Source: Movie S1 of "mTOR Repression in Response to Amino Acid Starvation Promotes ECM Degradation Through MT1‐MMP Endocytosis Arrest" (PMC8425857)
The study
The authors culture human breast cancer cells (MDA-MB-231) on or in extracellular matrix, in complete or nutrient-depleted medium, and ask how nutrient supply and mTOR signalling affect matrix degradation. Invadopodia are actin-based cell-matrix contacts that can degrade matrix; TKS5 is a scaffold protein used to mark them.

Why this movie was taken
It is the nutrient-replete condition (complete medium, "CM" on the title card), for comparison with a separate movie of starved cells. An MDA-MB-231 cell expressing TKS5-GFP (green) is plated on a layer of fluorescently labelled fibrillar type I collagen (magenta). One image per minute for 60 min. The file opens with a title card and ends with still time projections: seven frames 10 min apart, coloured by time (colour bar, frames 001 to 060, dark red through green, blue and magenta to yellow and white). In these stills, left appears to be TKS5-GFP and right collagen; the panels are not labelled. In the projections colour means time, not marker. No scale is given.

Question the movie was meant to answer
In complete medium, where is TKS5 in the cell, how does its distribution behave over time, and what, if anything, happens to the collagen fibres?

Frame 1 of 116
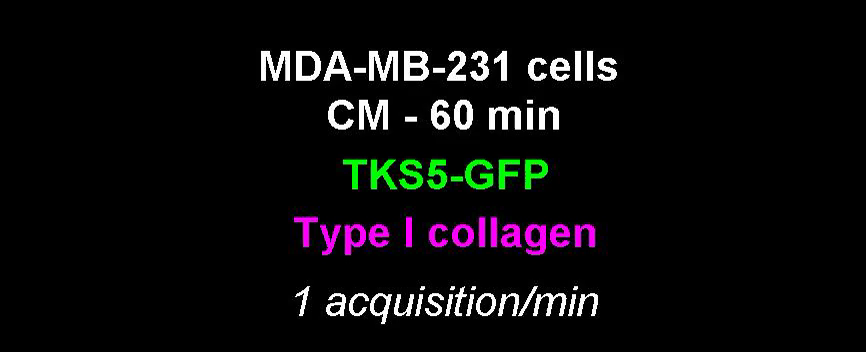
The system is an invasive breast cancer cell, MDA-MB-231, resting on a bed of fibrillar type I collagen, the main fibrous protein of the stroma such cells must cross. From other work, these cells build invadopodia where their ventral membrane touches matrix: TKS5, a Src substrate, binds phosphoinositides through its PX domain and uses its SH3 domains to gather actin regulators such as N-WASP. Branched actin then grows at the site, and the membrane protease MT1-MMP is delivered there to cleave collagen. On fibrils, these contacts often lie along the fibres as elongated or curved structures, and actin growth can push fibres aside as they are cut.

TKS5-GFP therefore reports where the scaffold gathers, while labelled collagen reports fibres being moved, bundled or lost; TKS5 alone does not prove degradation. Complete medium supplies amino acids and growth factors, so mTORC1 is expected to be active, though nothing here measures it. This cell is the fed reference for the starved one.

No cell is visible yet: the title card only establishes the condition, the two markers and one image per minute for 60 min, an interval suited to contacts that persist for minutes to hours. The starting state of TKS5 and the fibres remains unknown.

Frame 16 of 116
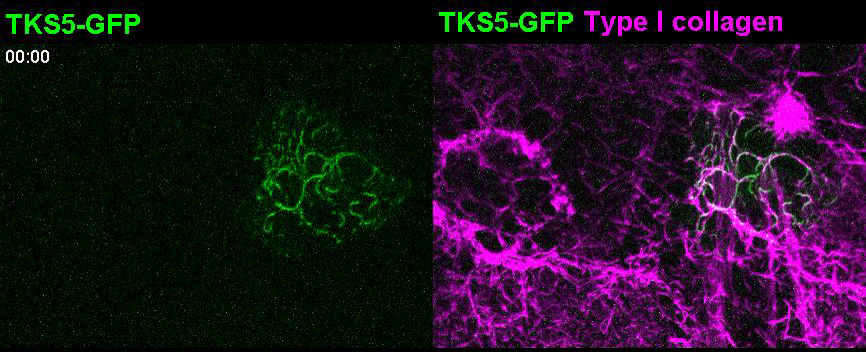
At the first time point (00:00) the fed cell has already built an extensive set of matrix contacts: TKS5 is concentrated in thin arcs, near-complete rings and short curved segments across its ventral surface, with only a faint diffuse pool between them. Most of these structures coincide with collagen fibres, so the fibre probably sets where the scaffold assembles, giving long contacts rather than dots. In this cell line, silencing the collagen receptors β1 integrin or DDR1 left such contacts intact, whereas surface MT1-MMP itself was needed to form them (PMC6814785), so the protease may act as the fibre sensor.

Collagen beneath the cell outlines open loops, with little signal inside several of them and dense bundles along one edge. Fibres bowed around cleared spaces fit actin-driven pushing combined with MT1-MMP cleavage, but one time point cannot separate these from the original weave of the gel. A few TKS5 segments have little collagen beside them; the fibre there may be cut, thin or out of focus.

A larger collagen-rimmed gap away from this cell lacks TKS5-GFP; an unlabelled cell may have made it.

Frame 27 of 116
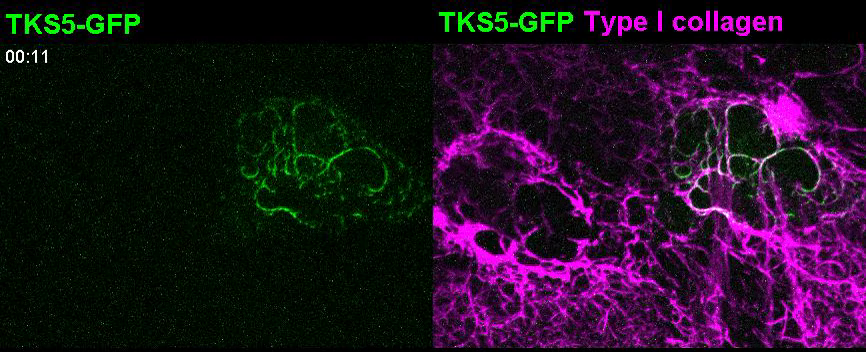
The fed cell is remodelling the collagen under it within minutes, with TKS5 staying on the fibres as they move. The many short TKS5 segments give way to fewer, longer arcs. Two collagen loops widen: the rounded one toward the cell's tapered side nearly doubles in area between about 2 and 11 min, while the one between a straight fibre and the dense collagen clump, already open by 1-2 min, grows more slowly. This weakens the idea that the loops were simply the gel's original weave.

TKS5 on the bowed fibres fits branched actin pushing them outward, probably with MT1-MMP cutting fibres so that they yield. In the same cell line, blocking myosin II left such expansion unchanged while blocking actin growth or proteolysis slowed it (PMC6814785), so contractile pulling is the less likely cause; neither force nor cleavage is measured here.

The TKS5-negative area also opens smooth, rounded holes, and by 9-11 min the strand joining its collagen clump to the lower bundle has parted, by cleavage, tension or loss of focus. This strengthens the case for a neighbouring cell without detectable TKS5-GFP.

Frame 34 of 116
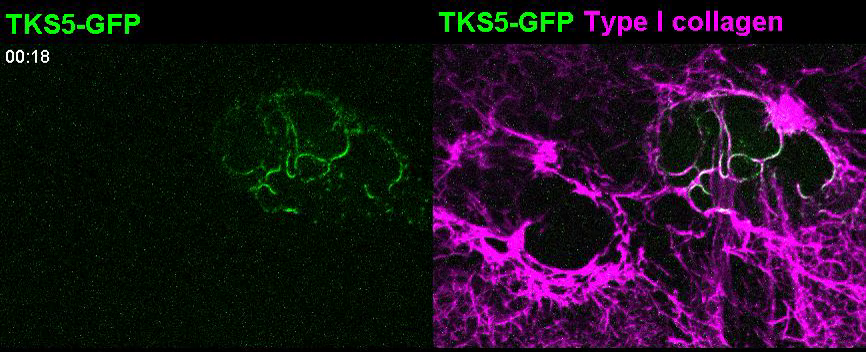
The fed cell keeps sweeping collagen outward, merging small matrix openings into larger ones while TKS5 follows the displaced fibres. The rounded loop on its tapered side moves out until its arch meets the dense collagen clump, at about 13-14 min. TKS5 then fades from the top of the arch but persists on its outer arc and hooked end, and on the inner limb, which now runs from the cell's centre up to the clump. Contacts therefore probably disassemble where a fibre has been displaced or has lost membrane contact. On the opposite side, which is advancing, many short TKS5 segments disappear as a wide gap opens, and the lower TKS5 arc breaks up into a small loop and fragments.

The TKS5-negative opening widens steadily too. The stub left by the parted strand folds outward, and collagen thickens along the rim, so much of it is being pushed and compacted rather than simply dissolved. Cutting probably helps the network yield, but is not shown directly. This probable neighbour means that not all remodelling here can be credited to the labelled cell.

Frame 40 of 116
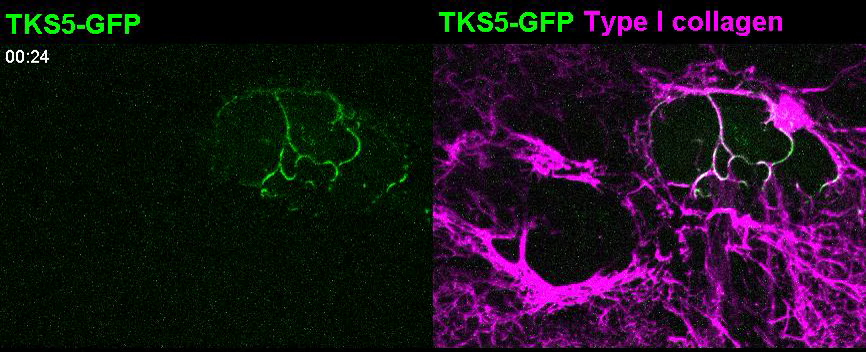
The fed cell is gathering its scattered matrix contacts into a connected network on the fibres it is displacing. Two neighbouring strands beneath it draw together into one TKS5-coated strand by about 20-22 min, branching below into small scalloped arcs, while the loop beside it opens as its lower border parts. TKS5 also traces the upper arch more continuously, so contacts there can strengthen again on a displaced fibre. On the tapered side, the hooked outer contact shrinks to short segments although collagen remains, which fits scaffold disassembly without loss of the whole fibre.

Between this cell and the probable neighbour, the collagen network fails. Strands separate at about 19-21 min, one piece draws back toward its clump, and the rim breaks into curled fragments by 24 min. Recoil suggests the strands were under tension; cleavage probably weakened them, but rupture by force alone is possible. The neighbour's lower rim meanwhile compacts into a dense cable, so breakage and bundling proceed together.

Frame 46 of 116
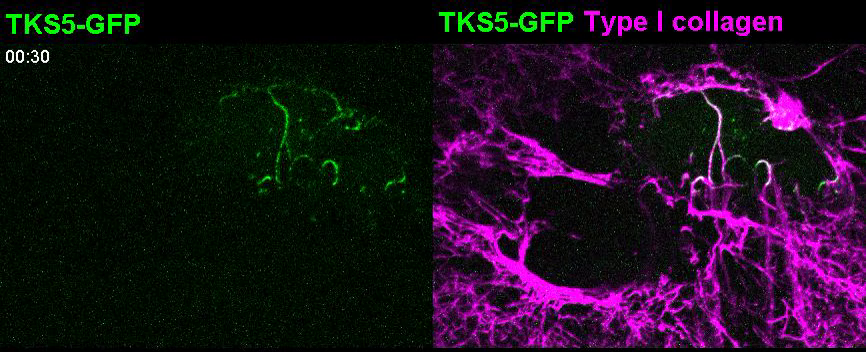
The fed cell loses one of its main TKS5-coated fibres by sudden breakage. The long arc running down from the dense collagen clump is intact at 25 min, but by 26 min its collagen and TKS5 have vanished together along most of its length and two cleared spaces have merged. The small arc at its base is left as a TKS5-rich hook with a short, fading stub of the broken limb, and a short TKS5 remnant stays by the clump. This speed fits a strained fibre snapping and recoiling, probably after MT1-MMP had weakened it: in the same cell line an MMP inhibitor makes such ruptures rarer (PMC6814785), though cleavage is not shown here. Scaffold persisting on the hook suggests that contacts survive where membrane still grips collagen.

The central strand keeps its TKS5 but loosens into two strands below, while the scalloped arcs separate into isolated hooks. The outer side of that loop fades in both markers. TKS5 puncta also dot the cleared space under the cell's centre.

Beside the probable neighbour, the thin rim instead fades gradually from about 28 min as bright bundles remain nearby, so bleaching is unlikely; proteolysis, thinning or loss of focus could explain it. The bundle above draws into a tighter, tapered cable.

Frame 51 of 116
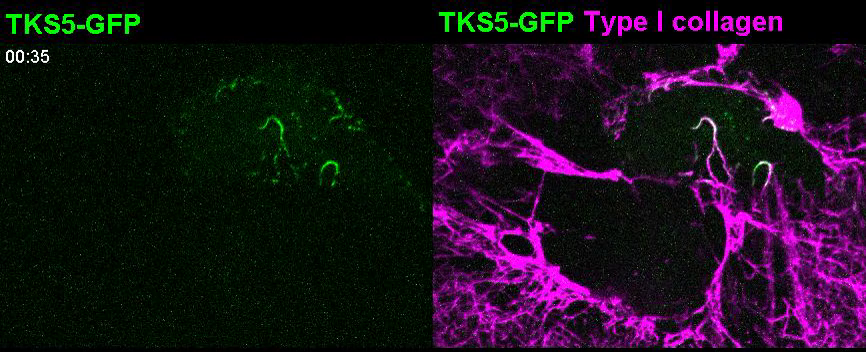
The fed cell loses its other long TKS5-coated fibre, this time with visible recoil. The central strand is still tethered to the upper arch at 30 min, its upper part thins by 33-34 min, and at 35 min it has come free and curled into a hook. Thinning before release fits local weakening, probably by MT1-MMP, followed by rupture under load, though slippage from the arch is possible. TKS5 stays bright on the recoiled hook, as on the earlier one, so the scaffold does not need a taut fibre. TKS5 on the upper arch breaks into puncta while its collagen remains. The outermost TKS5 hook on the tapered side shrinks to a spot by 34 min and is gone at 35, as that margin draws straight and a thin tail with a faint TKS5 tip extends beyond it. The opposite margin has meanwhile advanced, so this taper is probably the cell's rear starting to withdraw.

The probable neighbour's opening expands toward this cell: curled fragments fade or join the far rim, which becomes a smooth, bowed cable by 34-35 min. A strand on the opposite side straightens, consistent with tension. Pushing and compaction therefore continue without detectable TKS5-GFP.

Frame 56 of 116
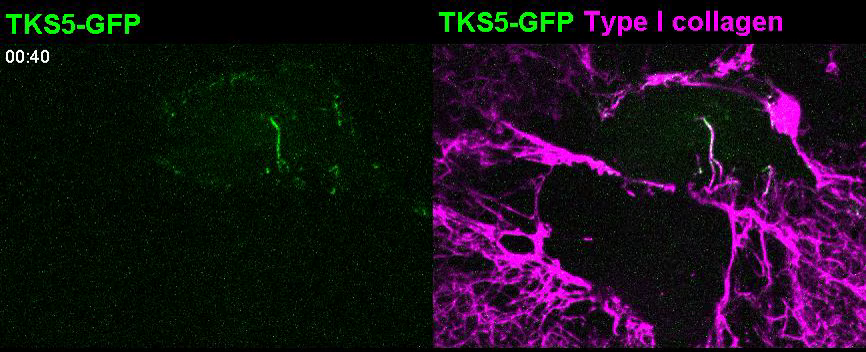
The fed cell begins to move as a whole, withdrawing its tapered side while the opposite margin advances, so the taper is its rear. The straight rear margin draws in and leaves a thin tail tipped with TKS5, which fits a last adhesion holding while the rear retracts.

The two broken fibres beneath it shorten more slowly than they snapped. From 35 to 40 min the central hook loses its curved tail step by step until a nearly straight shaft remains. The shaft's top does not rise, as simple uncurling might predict, so the fibre has probably shortened through cleavage, although tilting out of focus is possible. TKS5 stays concentrated on the upper shaft as it weakens on the lower branches, which draw closer together. The second hook dwindles to a short kinked stub, with TKS5 briefly extending past its visible collagen, perhaps where fibre has just been lost or is too thin to detect.

Between this cell and the probable neighbour, the thin connecting strand sharpens by 38-40 min along the fed cell's lower margin, with a gap near its far end and weak TKS5 beginning to line it. A small collagen fragment appears in the opening at 37-39 min, and the neighbour's lower rim opens and retreats.

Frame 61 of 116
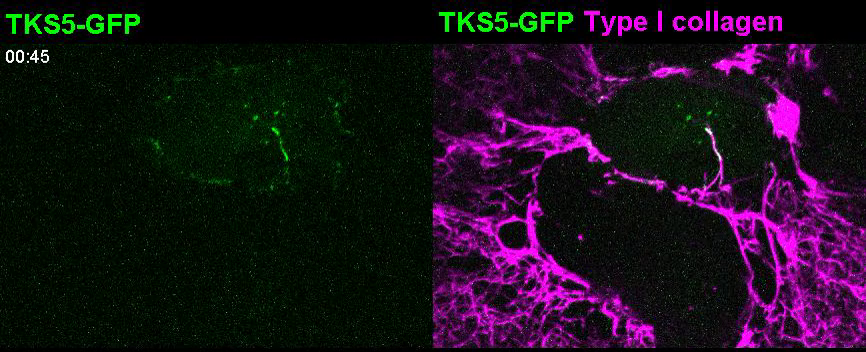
The fed cell builds TKS5 contacts at its advancing margin while its central fibre keeps remodelling behind. A band of TKS5 now lines the lower front edge where it lies on the collagen strand separating it from the probable neighbour and on the tip of the collagen tongue ahead. The neighbour's own rim carries none, so this is scaffold assembling where this cell touches fibre. The strand's pieces align into a nearly continuous line, perhaps compressed from both sides, and the tongue kinks at its tip, probably pushed by the front.

TKS5 puncta, seen earlier in cleared space under the cell's centre, stand out around the shaft's free end from 41-42 min. They could be dot-like invadopodia, scaffold on undetectable fibre remnants, or TKS5 on vesicles.

The shaft buckles into a wavy form at 43 min, then straightens and tilts by 44-45 min as its two lower branches become one. Such bending fits local pushing on a slack fibre. TKS5 leaves the second stub's site while collagen remains there, and the thin rear tail loses its TKS5 tip by 44 min. The upper arch loses much of its collagen beside the dense clump, by cleavage, rupture or loss of focus, and the neighbour's opening widens elsewhere.

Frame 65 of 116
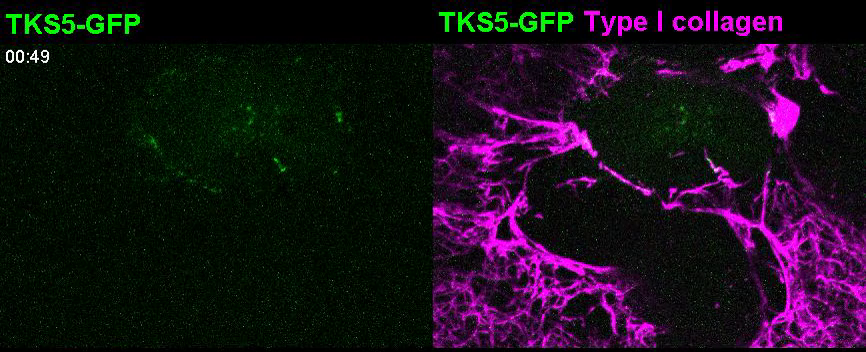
The fed cell is now losing most of its central TKS5-coated fibre as its body moves past it, and the scaffold persists there only where fibre remains. The shaft stays long through 46-47 min, then its free top drops until a short kinked stub is left at 49 min, with TKS5 confined to the stub. A small collagen piece beside it from 48 min could be a cut fragment, so cleavage is plausible, but buckling or tilting out of focus could also shorten it. The TKS5 puncta persist and regroup under the cell's centre, shifting forward with it, which suits vesicles inside the cell better than contacts anchored to matrix. TKS5 condenses into a compact spot at the rear, beside the dense collagen clump. At the front it stays on the tongue's tip and along the barrier strand.

The probable neighbour keeps pushing its rim outward: a rounded collagen loop is squeezed into a narrow wedge while the rim bows and smooths. A loose fragment moves toward that rim, perhaps carried by the neighbour's surface. On the opposite side, an inner strand fades against a thick outer cable.

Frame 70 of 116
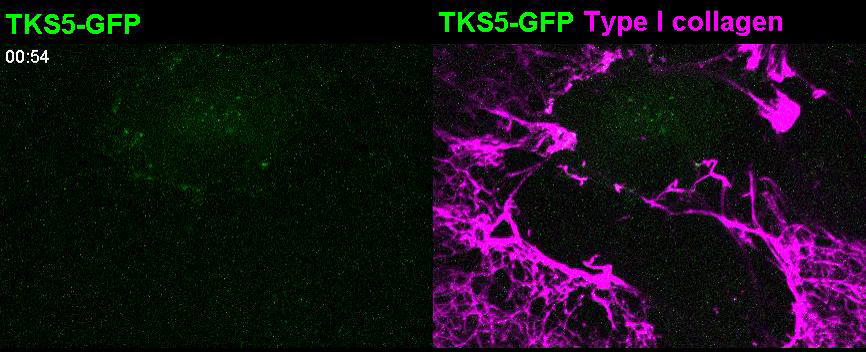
The fed cell releases its rear contacts and keeps advancing toward the collagen tongue. The TKS5 spot beside the dense clump is lost by 51 min as the rear margin draws away from it. As the central stub kinks, its TKS5 condenses into a compact spot at the tip by 51-52 min, then fades by 54 min although a bent, branched piece of collagen remains. The diffuse TKS5 pool holds steady and the central puncta remain visible, travelling with the cell, so bleaching can explain little of this; scaffold disassembly fits better. Meanwhile small TKS5 spots spread along the front, many on collagen, and the tongue's tip becomes blunt, probably because the margin presses on it.

The barrier to the probable neighbour now fails: its longest piece persists to 52 min, thins at 53 and is reduced to a small knob by 54. This cell's TKS5 had lined the strand, so cleavage from this side followed by rupture would fit, but loss of focus is possible. The neighbour's lower rim thickens and gathers into a knot from 51-52 min, so compaction continues without detectable TKS5-GFP.

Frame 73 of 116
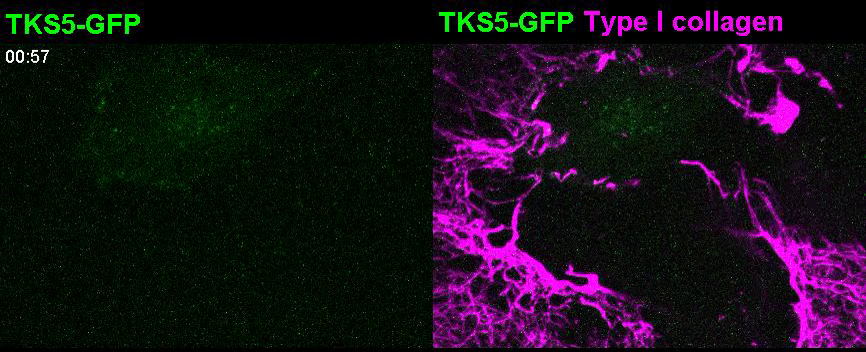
The fed cell moves on into the collagen tongue while the last continuous collagen fibre along its lower border fails. That fibre still reaches the far bundle at 56 min, but by 57 only a row of short pieces lies along the margin. Such abrupt loss fits rupture of a strained fibre, perhaps weakened by MT1-MMP, and leaves little visible collagen between this cell's cleared area and the probable neighbour's. Just before, at 55-56 min, the bent central piece unfolds into an extended strand as the cell's rear passes over it, suggesting it was released from a constraint or drawn along.

The last TKS5 spot on that piece's tip is gone at 55 min. At the front TKS5 is dimmer but still lies on the tongue's tip and on the collagen pieces along the lower border. The tongue is pushed back and opens into curled strands, so even weak contacts accompany substantial collagen displacement; general pressure from the cell margin may do much of it. The central puncta keep pace with the moving cell, again favouring vesicles.

Beside the neighbour, a strand detaches from the tongue, while its triangular loop opens on one side at 55-56 min.

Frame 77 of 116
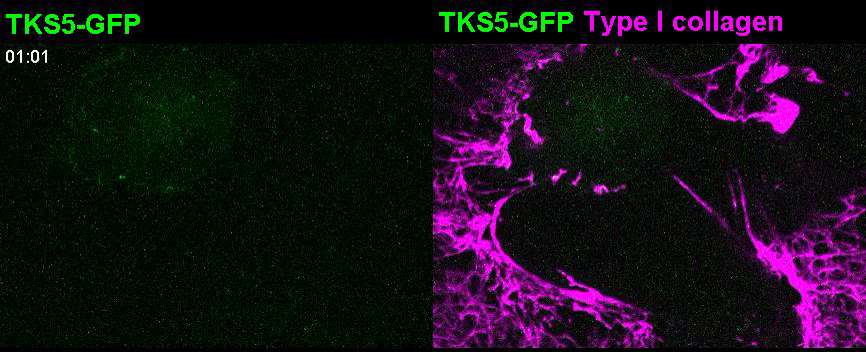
The fed cell becomes compact and rounded as it advances on the collagen tongue, with most of its TKS5 now diffuse. Its margin presses back the tongue, which breaks into a separate kinked piece by 61 min, while the rear edge draws in. Behind it, strands from the dense clump extend toward the cell and straighten from 59 min, and a hooked fibre below has become straight by 58 min. This fits traction through lingering rear adhesions, which is the pulling expected of a migrating cell and distinct from the outward pushing seen earlier under its contacts; the neighbour could also tension the lower fibre.

TKS5 is not wholly lost: weak signal still lines the collagen at the front, and a compact spot at 61 min coincides with one of the collagen remnants on the lower border. These pieces tilt and shift but remain, so rupture has not been followed by rapid complete digestion.

The probable neighbour pushes its rim into a smooth arc, squeezing the triangular loop to a sliver: displacement and compaction still proceed without detectable TKS5-GFP.

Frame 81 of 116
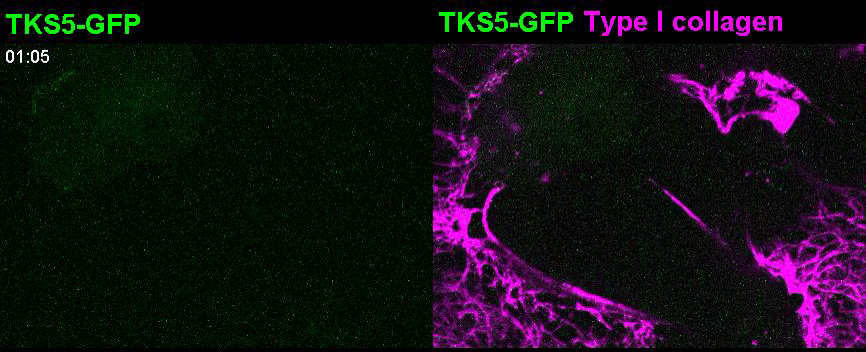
The fed cell keeps migrating, collapsing the collagen tongue and retreating from the dense clump. Strands on the trailing side stay stretched toward the cell's rear through 62 min, then from 63 min draw back and fold into a sharply bent, compact mass, consistent with release of adhesive traction and elastic recoil. TKS5 briefly gathers again as a row of spots at 62 min along the lower border, on the collagen remnants there, and fades by 64. By 64-65 min it forms a faint arc at the advancing margin near remaining collagen. The scaffold can therefore still reassemble where the moving cell meets fibre, while most of it stays diffuse.

The collagen remnants along the lower border last until 63 min, then dwindle to one blurred spot by 65, as does the kinked piece of the tongue. Cleavage may contribute, but blurring and dimming of the neighbour's lower cable suggest loss of focus too.

The probable neighbour's squeezed loop reopens into a wide pocket as collagen behind it rearranges, so that compaction was partly reversible. Its rim loses its upper attachment and ends in a small curl.

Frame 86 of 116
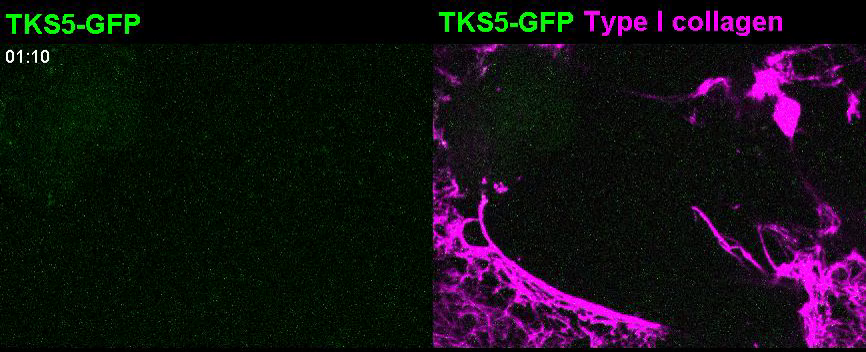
The fed cell keeps moving away from the dense clump and partly leaves view, while the matrix behind it goes on rearranging without visible TKS5 contacts. The faint TKS5 arc at its front persists at 66 min but gives way to brief, dim streaks along the advancing margin, mostly where it meets collagen, so any new scaffold assembly there is weak or short-lived. Collagen ahead of that margin becomes sparser by 69-70 min, perhaps swept aside or cut.

The clump loses most of its kinked side strand by 69 min and separates into compact masses. One tapers to a thin strand that draws the far collagen bundle into a peak at 68 min; this suggests tension, although the fed cell is now distant, so another cell or stored network stress is probably responsible. The nearby straight fibre instead bends and forks from 67 min, consistent with slackening.

The probable neighbour's lower cable sharpens into a continuous, smooth rim, so its earlier dimming was mainly loss of focus, not digestion. Small fragments persist beside the rim's free tip from 67 min.

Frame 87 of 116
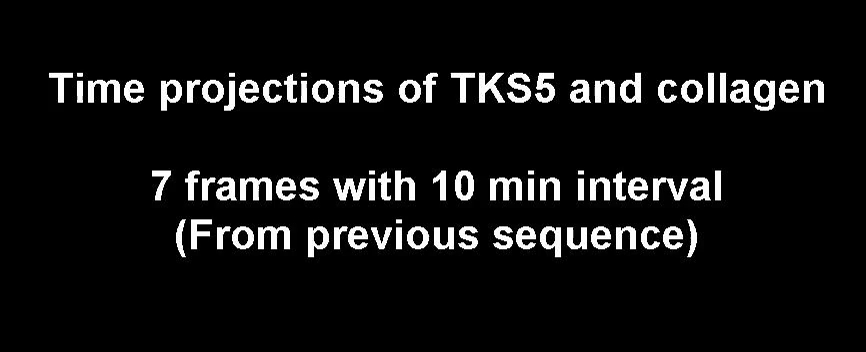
The system shows no new change here: live recording stops at 70 min, and a title card introduces the time projections. The fed cell's last visible state is a faint, diffuse TKS5 pool at the edge of the field. No bright contacts are left on the collagen, while a smooth, compacted fibre rim and scattered fragments border a largely cleared space. The cell thus went from extensive fibre-bound TKS5 to little detectable assembly as fibres broke and it moved more than its own length away. The diffuse pool dimmed by about a third, mostly before 30 min, so bleaching can account for only a small part of the contacts' loss.

The projections sample this sequence every 10 min, so they can test whether contacts and fibres stayed in place or shifted together. Persistent structures should overlap across times, and displaced ones should separate. They cannot resolve the minute-scale ruptures or distinguish cleavage from pushing. Seven such images span about 60 min, so they probably omit part of the cell's later departure.

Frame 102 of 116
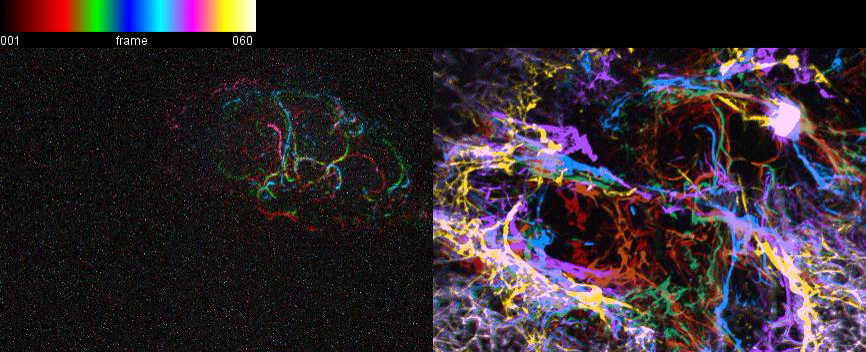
The projection shows that the fed cell's TKS5 contacts are long-lived enough to follow but are rarely fixed in place: most arcs carry a single time or neighbouring times. The structures match the live images at about 9, 19, 29 and 39 min; the first sample falls at the dark end of the scale and hardly shows. The rounded loop on the rear side leaves successive arcs progressively farther out, and the central shaft at 39 min lies beside its earlier course. Only the small scalloped contacts below that strand overlap appreciably. The samples from 49 and 59 min add almost no sharp TKS5, consistent with the scaffold's dispersal; the faint spots along the upper and front margin belong mainly to about 39 min.

Around the probable neighbour, collagen rims form an ordered series: early strands lie inside the opening, later and thicker bands farther out. The dense clump and distant meshwork overlap across times, so field drift cannot explain this. Local pushing and compaction fit best, still without detectable TKS5-GFP. Early fibres under both cells lack later counterparts there, which fits clearance by displacement, cleavage or both; the projection cannot separate them.

